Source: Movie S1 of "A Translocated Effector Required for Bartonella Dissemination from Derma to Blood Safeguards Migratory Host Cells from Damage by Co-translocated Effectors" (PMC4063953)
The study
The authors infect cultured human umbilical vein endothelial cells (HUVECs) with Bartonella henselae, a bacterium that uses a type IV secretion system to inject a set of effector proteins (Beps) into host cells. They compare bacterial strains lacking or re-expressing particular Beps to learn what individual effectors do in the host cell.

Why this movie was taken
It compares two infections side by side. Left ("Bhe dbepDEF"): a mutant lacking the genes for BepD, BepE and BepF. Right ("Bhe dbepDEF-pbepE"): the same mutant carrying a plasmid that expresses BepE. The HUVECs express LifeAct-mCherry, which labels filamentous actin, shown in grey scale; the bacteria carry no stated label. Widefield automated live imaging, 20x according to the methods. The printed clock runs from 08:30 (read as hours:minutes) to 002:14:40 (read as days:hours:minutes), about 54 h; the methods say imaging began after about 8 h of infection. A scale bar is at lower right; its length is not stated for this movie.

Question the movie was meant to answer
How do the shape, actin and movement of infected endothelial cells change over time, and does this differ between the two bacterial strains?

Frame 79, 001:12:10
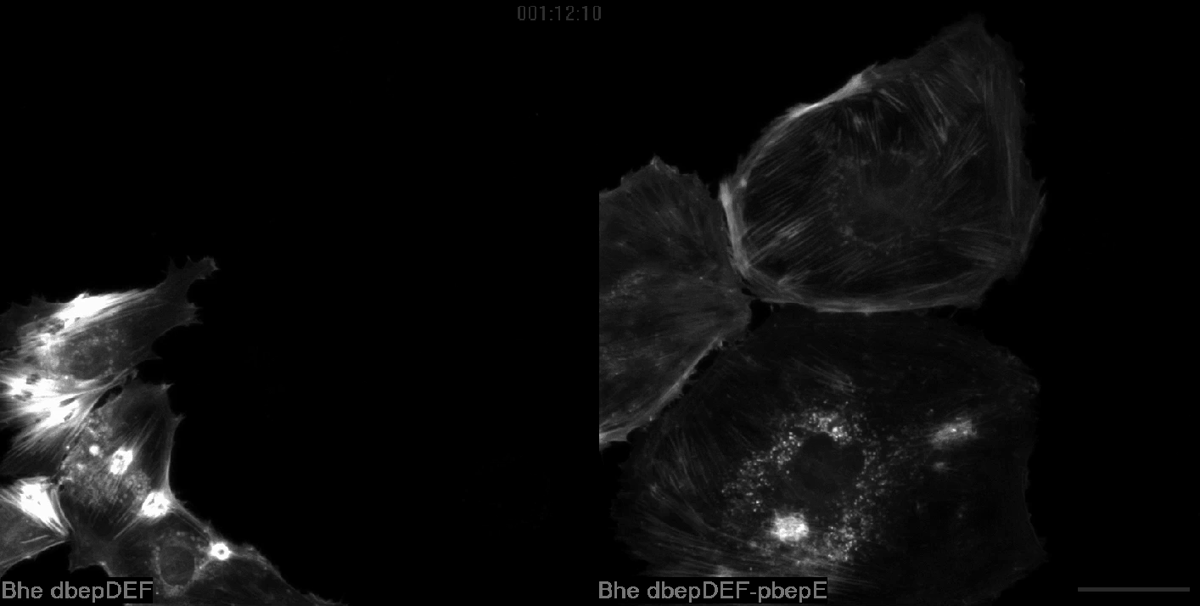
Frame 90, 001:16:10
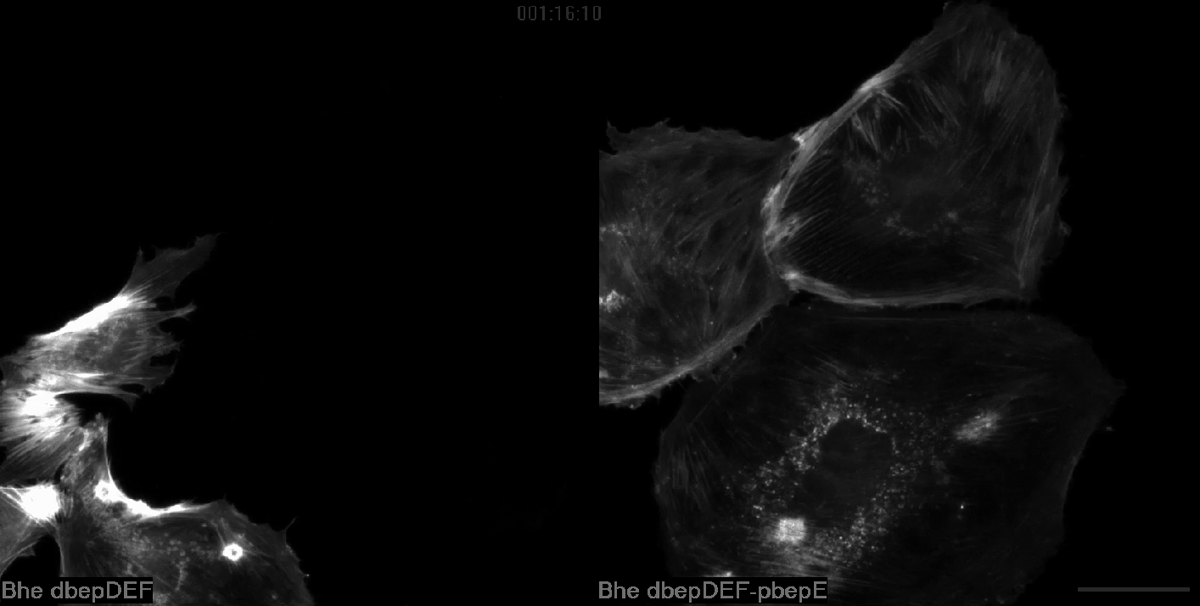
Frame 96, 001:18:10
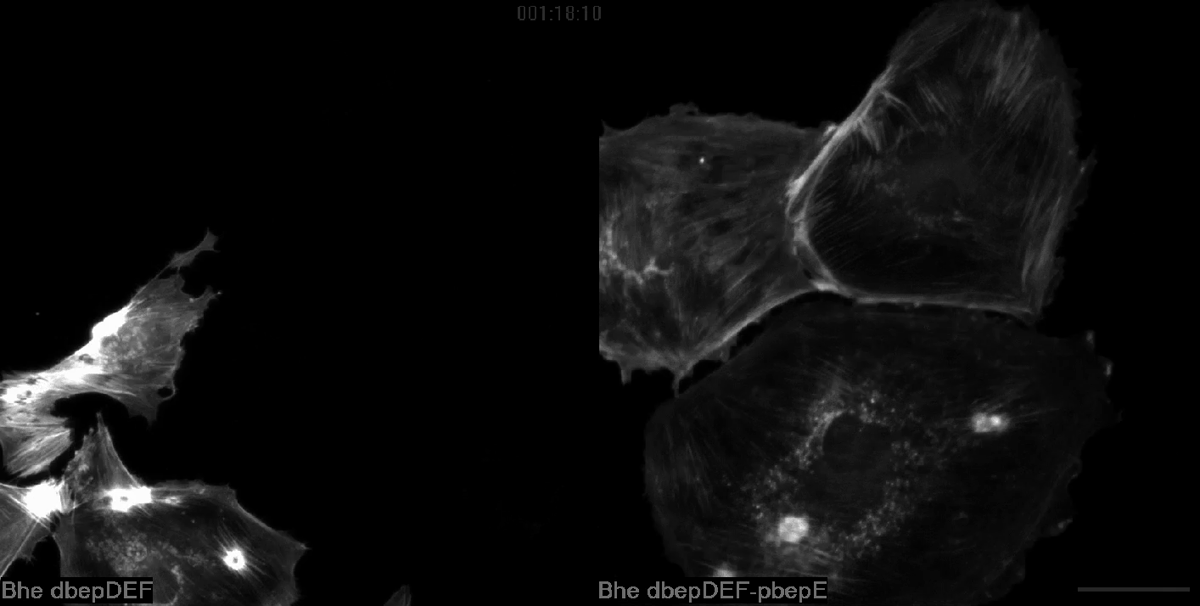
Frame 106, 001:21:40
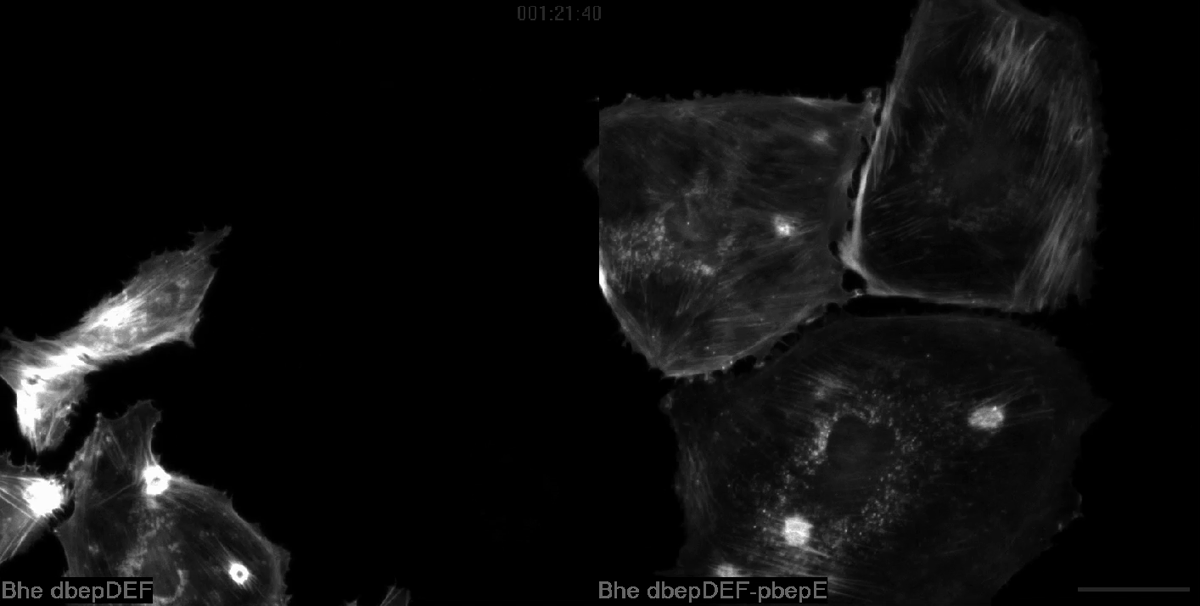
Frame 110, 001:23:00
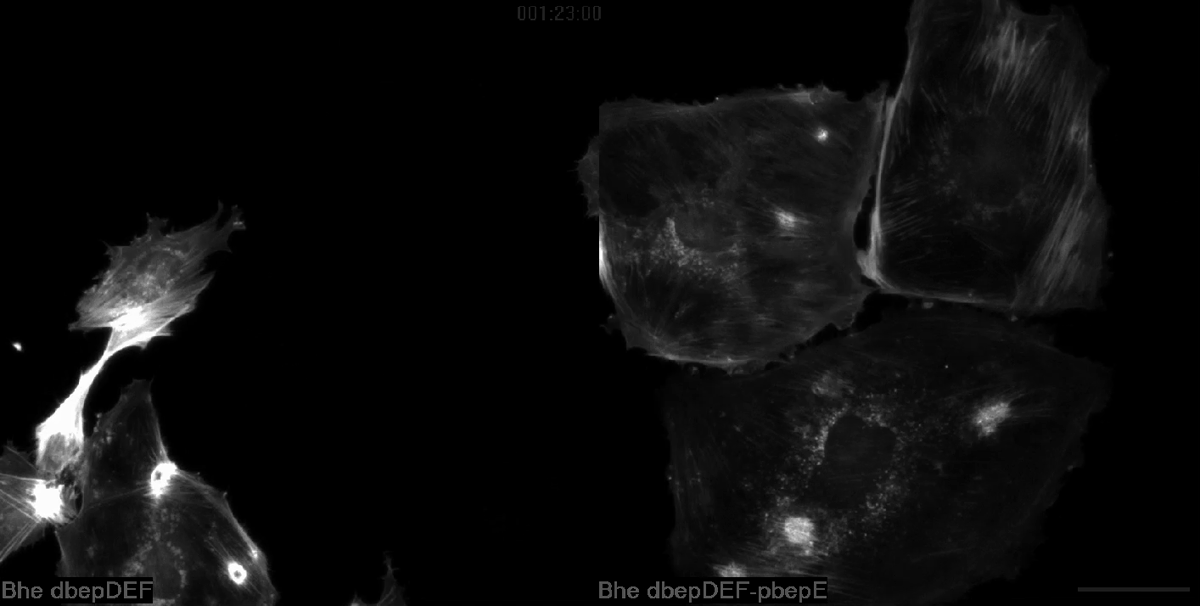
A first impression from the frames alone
The cell may shed its actin-focus (perhaps bacteria) load with its torn rear. Seen: between about 001:09 and 001:20 the dense actin with dark holes lies mainly in the rear lobe. That end is drawn out and severed (frames 110-112). Afterwards the nucleus-bearing part shows bundles and a cortical cap, but no clear dark-cored focus to the end. Known: dark-cored actin structures in Bartonella-infected endothelium often surround bacterial clumps. Inference: contraction could gather invasome-like sites in the rear, and tearing would then partition bacteria unequally, leaving a survivor with a lower load. It would also release a membrane-wrapped package of bacteria. The bacteria are unlabelled, so this is a hypothesis.

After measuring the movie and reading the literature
Torn-off cell rear: bacteria shedding not shown
In one infected blood-vessel cell, dark-centred actin spots lay mostly in the rear lobe shortly before it tore off, but similar spots were in the main body earlier and again later, and the bacteria were not labelled, so shedding of bacteria is not shown.

The decisive test, labelled bacteria counted on both sides of a tear in this mutant, cannot be run: the bacteria are unlabelled in the mutant movies and the display is clipped. What follows concerns one cell and its three tears.

The tearing is real. The cell stretches, its actin-rich lobe is severed between frames 110 and 111 and rounds up, and two smaller pieces follow near frames 126 and 145. The authors report exactly this, with this cell as Fig. 1A.

The first reader saw dark-cored actin mainly in the rear lobe. That is half right. In frames 70-85 cores favoured the nucleated body (1,016 against 694 pixels of core area); in frames 86-106 they favoured the lobe (1,058 against 293, or 78%). Over all 37 frames cores were found in the body in 21 and in the lobe in 34. This late bias counts for the shedding idea and against mine, although many lobe holes look like gaps between stress fibres.

The reader also saw no dark-cored focus afterwards. For frames 109-143 that is fair: only small or transient cores appear. It is wrong 'to the end', since cores are present in 9 of the last 12 frames, about 100 grey levels deep in frames 150 and 152, and Fig. 1A shows a ring in the nucleated rear at 2:11:00 and 2:11:30. These could be retained foci made visible again or new ones; clipping prevents a choice.

The one labelled comparison is wild type, Movie S2, one cell. The main bacteria-plus-actin focus, 578 of about 849 pixels at frame 50, stays beside the nucleus to frame 110. Two smaller foci, together about 30%, vanish from the overlap list on the retracting-tail side by frame 62 (images). So most of the visible overlap was kept, but some loss is possible. Movie S3 has rings near both the nucleus and the future break, with no bacterial label.

I favour, at about 70%, the known account: BepC raises RhoA-driven contractility and stabilises adhesions, so the rear cannot release and breaks, carrying whatever lies in it. That cause is from the literature, not tested in this cell. Selective, lasting shedding is about 10%. The nearest paper is the source itself; what remains beyond it is an open question, not a finding. Some source figures, including 3 and 5, were not opened, and no calls remain.

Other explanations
(a) Selective shedding with a lasting lower load (first reader). FOR: 78% lobe share in frames 86-106; few stable body cores in frames 109-143; about 30% of S2 overlap area lost on the tail side. AGAINST: body favoured in frames 70-85; cores and ring again at 144-153; largest S2 focus retained. About 10%.
(b) Passive co-partition, some bacteria leaving with the pieces. FOR: lobe cores in 34/37 frames; S2 tail foci. AGAINST: nothing decisive, but no labelled bacteria. Compatible with the best explanation; about 50% for at least one fragment.
(c) Display or shape effect: gaps between fibres, and cortical actin of a rounded piece looking ring-like. FOR: elongated lobe holes; third piece ring-like as it rounds in Fig. 1A; clipping. AGAINST: the round ring at frames 54-62 resembles the neighbour's rings. The same doubt applies to the late body cores used against the claim. About 60% as a contributor.
(d) New foci from bacteria on the substrate after a real loss. FOR: late reappearance; plentiful substrate bacteria in S2. AGAINST: continuity hidden by clipping, so untested. About 15%.
(e) Foci merge or fade without any tear. FOR: the neighbour shows four large foci at frame 56 and two in view at frame 112, with no tear seen between. AGAINST: part of that cell leaves the field. About 30% as a contributor.

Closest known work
Nearest: PMC4063953 (opened), same cell and same tearing; left over is only the untested question of which piece carries bacteria. PMC7842960 (opened by keyword passages): BepC alone suffices for stress fibres and fragmentation; fragments do not look apoptotic or lysed; no bacterial count in passages seen. PMC7842913 (opened by keyword passages): BepC activates GEF-H1/RhoA/ROCK and stabilises adhesions; no bacterial partition in passages seen. PMC3197191 (opened by keyword passages): invasomes engulf bacterial aggregates, through BepG alone or BepC with BepF; this mutant lacks BepF but keeps BepG. PMC5854415 (search opening only, not opened): Chlamydia inclusion extrusion, a related idea by a different process. Searches on bacteria in migrating-cell fragments returned nothing closer.

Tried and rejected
Needed but impossible here: labelled bacteria counted on both sides of each tear in the mutant; unsaturated raw images; tracking one core through the tear. Done: core detection with the neighbour's rings as positive control. Rejected: area and intensity split of the first tear, because of clipping and possible merging of the lobe with adjacent cells. GFP overlap in S2: perinuclear actin-bright puncta mostly gave GFP fraction 0.0, large foci mostly about 0.6-1.0, arguing against channel bleed. S3 is grey-scale and cannot show bacteria.

